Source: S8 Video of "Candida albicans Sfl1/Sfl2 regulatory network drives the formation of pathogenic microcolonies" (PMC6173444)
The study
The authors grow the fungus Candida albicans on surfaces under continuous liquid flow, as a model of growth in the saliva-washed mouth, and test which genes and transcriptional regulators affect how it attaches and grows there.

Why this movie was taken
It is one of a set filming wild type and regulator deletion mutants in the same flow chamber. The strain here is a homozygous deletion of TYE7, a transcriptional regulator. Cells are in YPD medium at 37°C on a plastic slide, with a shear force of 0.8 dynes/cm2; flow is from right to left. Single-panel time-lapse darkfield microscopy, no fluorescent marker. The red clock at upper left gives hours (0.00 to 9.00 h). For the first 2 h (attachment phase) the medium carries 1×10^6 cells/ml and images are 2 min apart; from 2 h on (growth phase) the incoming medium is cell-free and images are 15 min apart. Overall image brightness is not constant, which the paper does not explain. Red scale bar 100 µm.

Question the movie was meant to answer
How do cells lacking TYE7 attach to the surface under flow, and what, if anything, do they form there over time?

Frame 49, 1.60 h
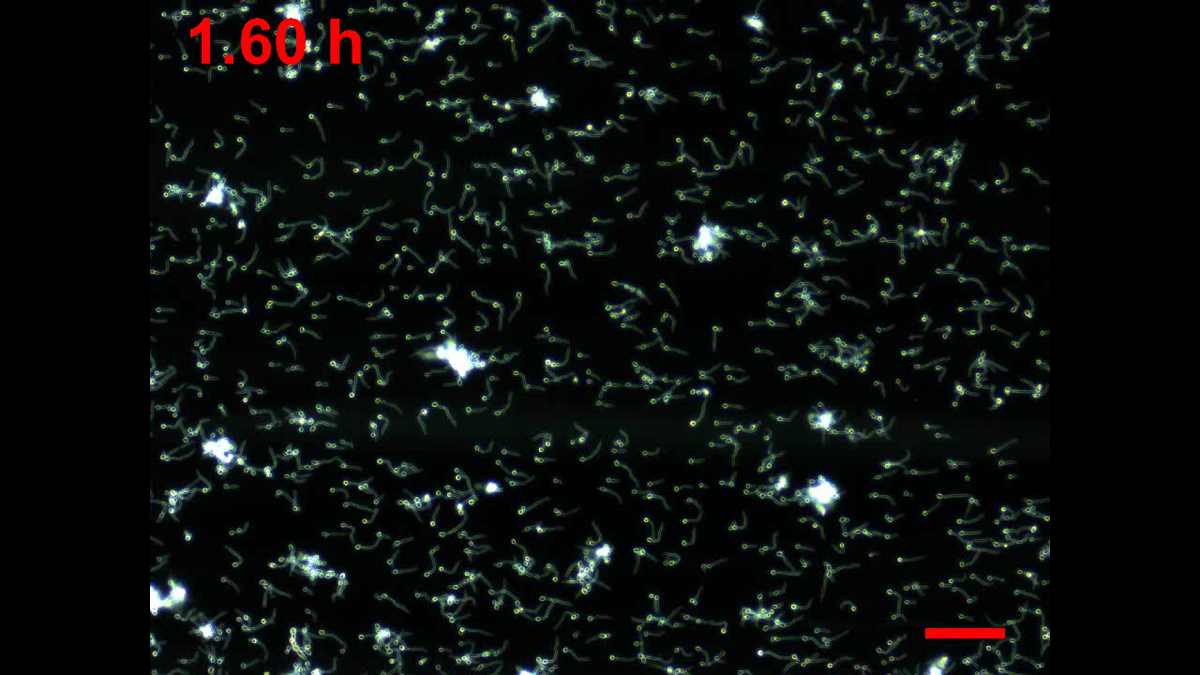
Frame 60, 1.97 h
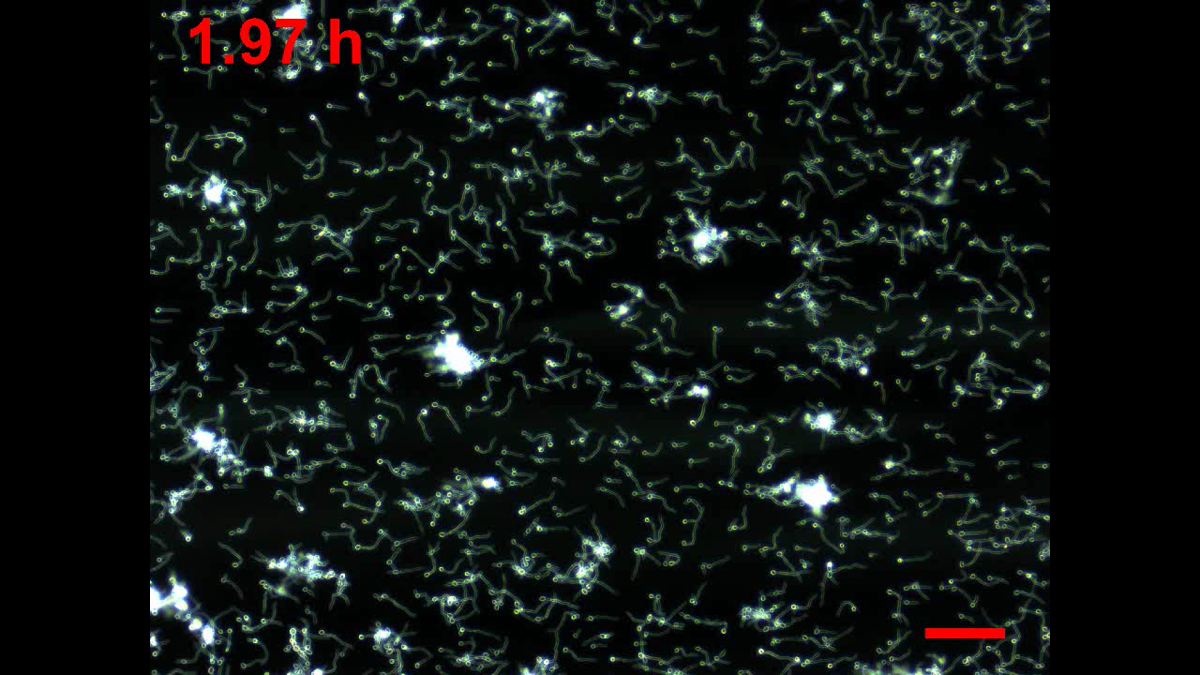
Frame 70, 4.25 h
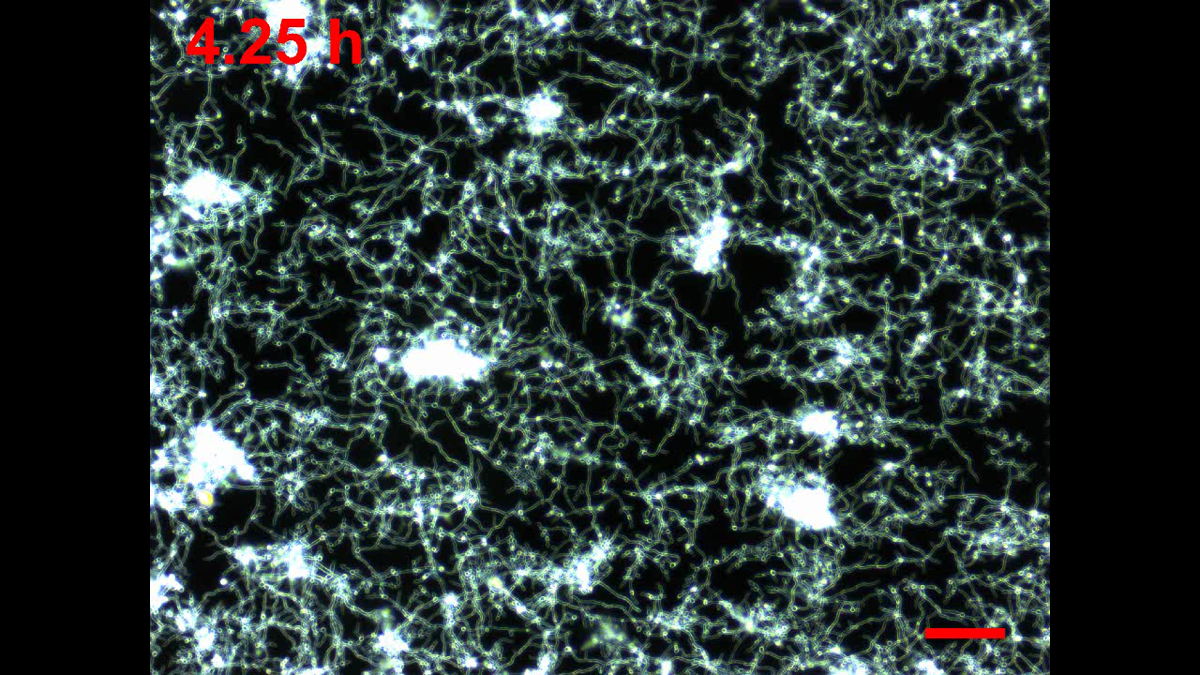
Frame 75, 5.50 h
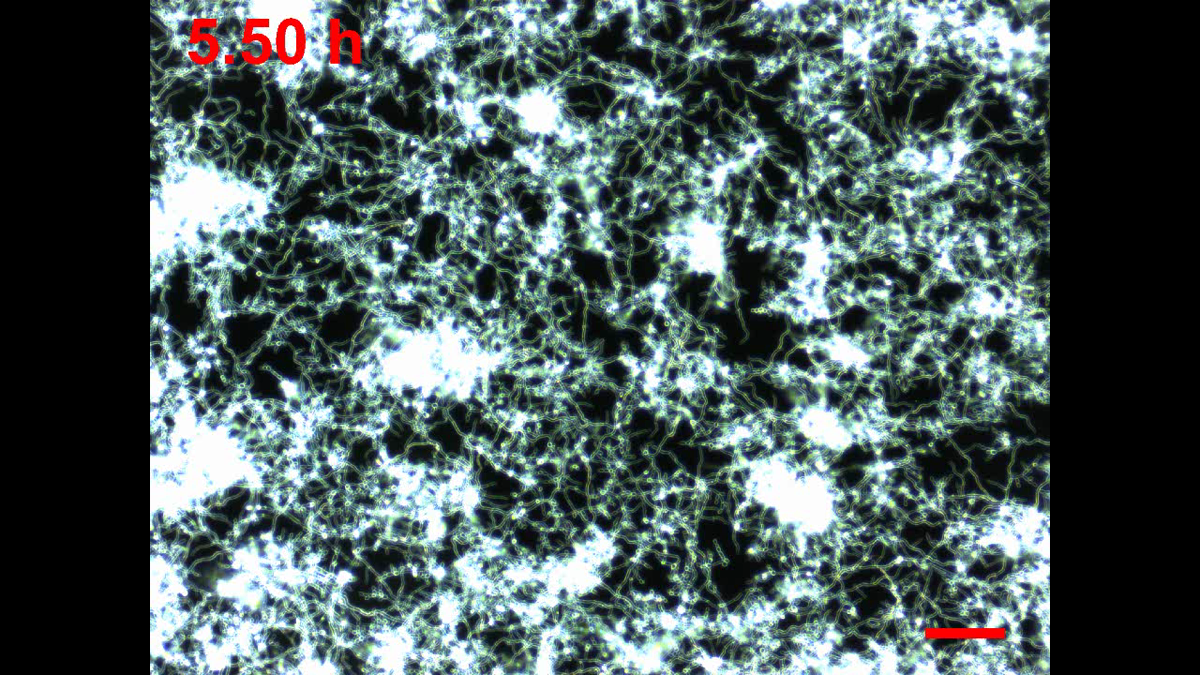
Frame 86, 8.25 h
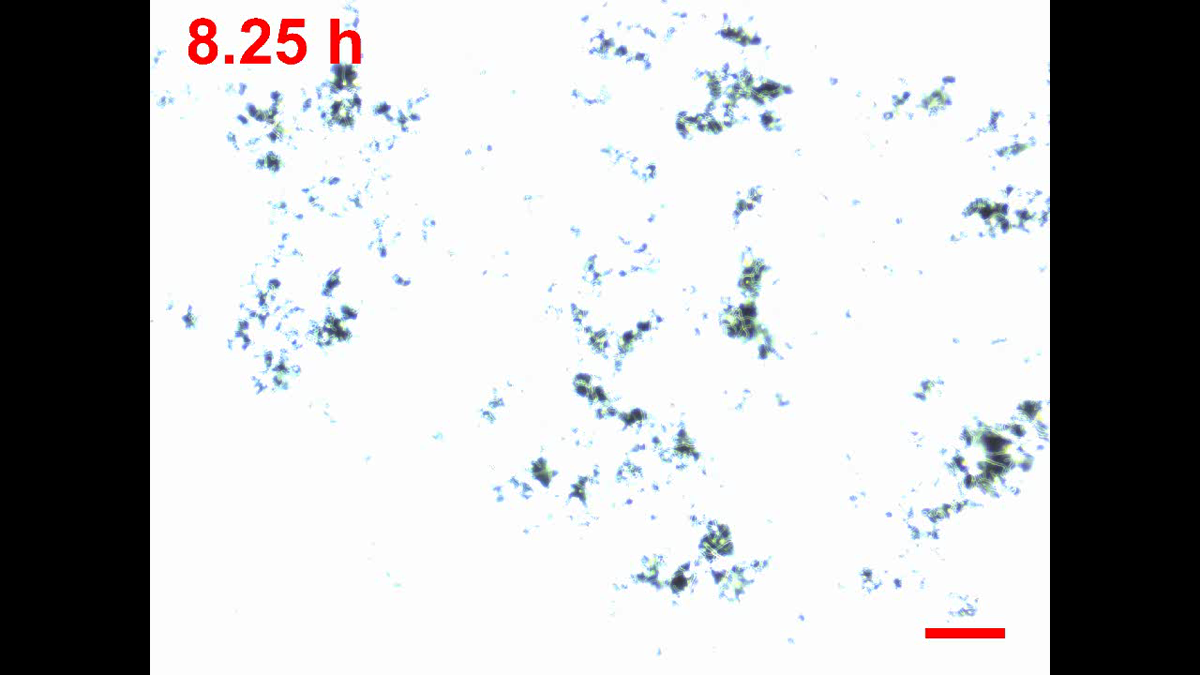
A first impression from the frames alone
Very high retention of single tye7 cells through the switch to cell-free medium. Seen and noted: mother cells keep their positions from the attachment phase, and more than nine in ten followed positions are still occupied at 2.75 h, against about half in the wild-type movie. Hyphal length was similar in both strains at 1.23 h, so early filament length alone does not explain the difference. Inference: loss of Tye7 may strengthen adhesion to plastic, for example by changing wall or adhesin expression, or may prevent an active release step. A flow disturbance of different size in each run is the alternative.

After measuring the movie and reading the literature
Wild type lost cells in steps; tye7 held
Yeast lacking Tye7 do stay put after the switch to cell-free medium, but so do three other mutants, and the wild-type film differs mainly because about half its cells are moved or lost within single 15-minute intervals, so these one-run films cannot show a Tye7-specific grip.

The decisive test, both strains side by side on one pump with recorded shear, cannot be done from these movies: there is one run per strain.

The first reader saw that cells lacking Tye7 stay where they landed after the switch to cell-free medium, while wild-type cells do not. The pixels support this. Matched to their own image, 707 of 864 tye7 cells are still in place at 2.75 h, against 137 of 344 wild-type cells; random positions match 2-7% of the time. The contrast holds at other thresholds, by eye and for isolated cells alone, 101 of 120 against 51 of 110.

It is not peculiar to tye7. Retention is 568/631 in mcm1, 660/801 in rca1 and 497/608 in efg1; the wild-type movie is the exception. Nor does its loss coincide with the switch: 97% stay through the first 15 minutes. Instead, 6 of 20 wild-type steps lose or shift about half of the cell area while 14 do not; tye7 has no such step in 20. The first step affects all six sectors of the field. This pattern suggests knocks from the flow, but no knock is caught in a frame, and the one bubble seen, in rca1, left neighbouring cells in place.

Several measurements favour a biological part. Before the first step wild type already retains less, 295/344 against 824/864. tye7, rca1 and mcm1 have longer filaments at 2 h (35-43 against 25 um), so the first reader's statement of similar length does not carry to that time. Small dips in tye7 and mcm1 may be a shock that was resisted. Heavy wild-type detachment at 37 C is reported in replicated work. On the other side, efg1, shorter than wild type, equals tye7 to 2.75 h, though it slips more afterwards, and longer wild-type filaments did not stay better at the first step. Replicated 23 C data give efg1 and wild type equal early detachment, unlike these two films.

The source paper already says the mcm1, tye7 and rca1 mutants had high adhesion and that wild-type cells detach continually; the same system links hyperfilamentous growth to low detachment. What is left is a caution: in this wild-type movie loss is stepwise, so its retention should not be used alone as the baseline for tye7. Cause and mechanism are untested.

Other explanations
1. Stronger hold from longer hyphae lying on the plastic, common to tye7, rca1 and mcm1 (about 38%). For: median filaments 35-43 vs 25 um at 2 h; higher pre-step retention; efg1, short, slips later; hyperfilamentous hog1 and sfl1 have lower early detachment, 0.11 and 0.04 vs 0.18 per h. Against: efg1 equals tye7 to 2.75 h; within WT longer filaments do not stay better at the first step, e.g. 0.65-0.71 below 32 um vs 0.47-0.48 above (n=80 components, small bins).

2. A tye7-specific gain of adhesion or wall change (about 5%). Against: three other mutants retain 0.82-0.90; tye7 adhesion to epithelium is not above WT in Fig 7B, a different surface. No adhesin measurement in these movies.

3. An active release programme in WT that tye7 lacks (about 6%). For: the paper says WT cells detach continually; abrupt early biofilm detachment in rich medium is described in an abstract (PMC2647545). Against: losses recur as whole-field steps with 0.84-0.93 kept in the others.

4. Measurement artefact (about 1%). Against: intensity-normalised matching, 2-7% chance, under 1 px drift, gallery by eye. Budding and crowding do lower matching in WT somewhat.

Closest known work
PMC6173444 (source; passages read): same observation in words, for three mutants together. Differs: no count per cell.

PMC6707306 (passages read): nearest external result. Same flow system, images at 23 C, n>=3; hyperfilamentous hog1 and sfl1 detach less; efg1 equals WT in early growth and fails later. tye7 not in the passages returned.

PMC5715965 (passages read): same apparatus; hog1 biomass explained by low detachment; WT at 37 C detaches about 5-fold more than at room temperature at 5 h. No tye7 in the passages read.

PMC8807691 (abstract only): tye7 hyperfilamentous under low oxygen; no flow retention in the abstract.

PMC2647545 (abstract only): abrupt detachment of a whole early WT biofilm in rich medium.

Left as new: only the per-cell counts and the finding that loss in this WT movie comes in steps.

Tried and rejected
Plain occupancy of positions: rejected, chance occupancy 0.68 in tye7. Drift and display scaling: excluded by registration and normalised matching. Loss caused at the switch itself: rejected, WT keeps 0.97 over 2.00-2.25 h. Loss confined to clumps or to one part of the field: rejected, isolated WT cells 32/73 and all six sectors affected at the first step. Filament length as the only cause: not supported by efg1 to 2.75 h or by length bins within WT, but bins are small. sfl1 movie: too few attached cells.

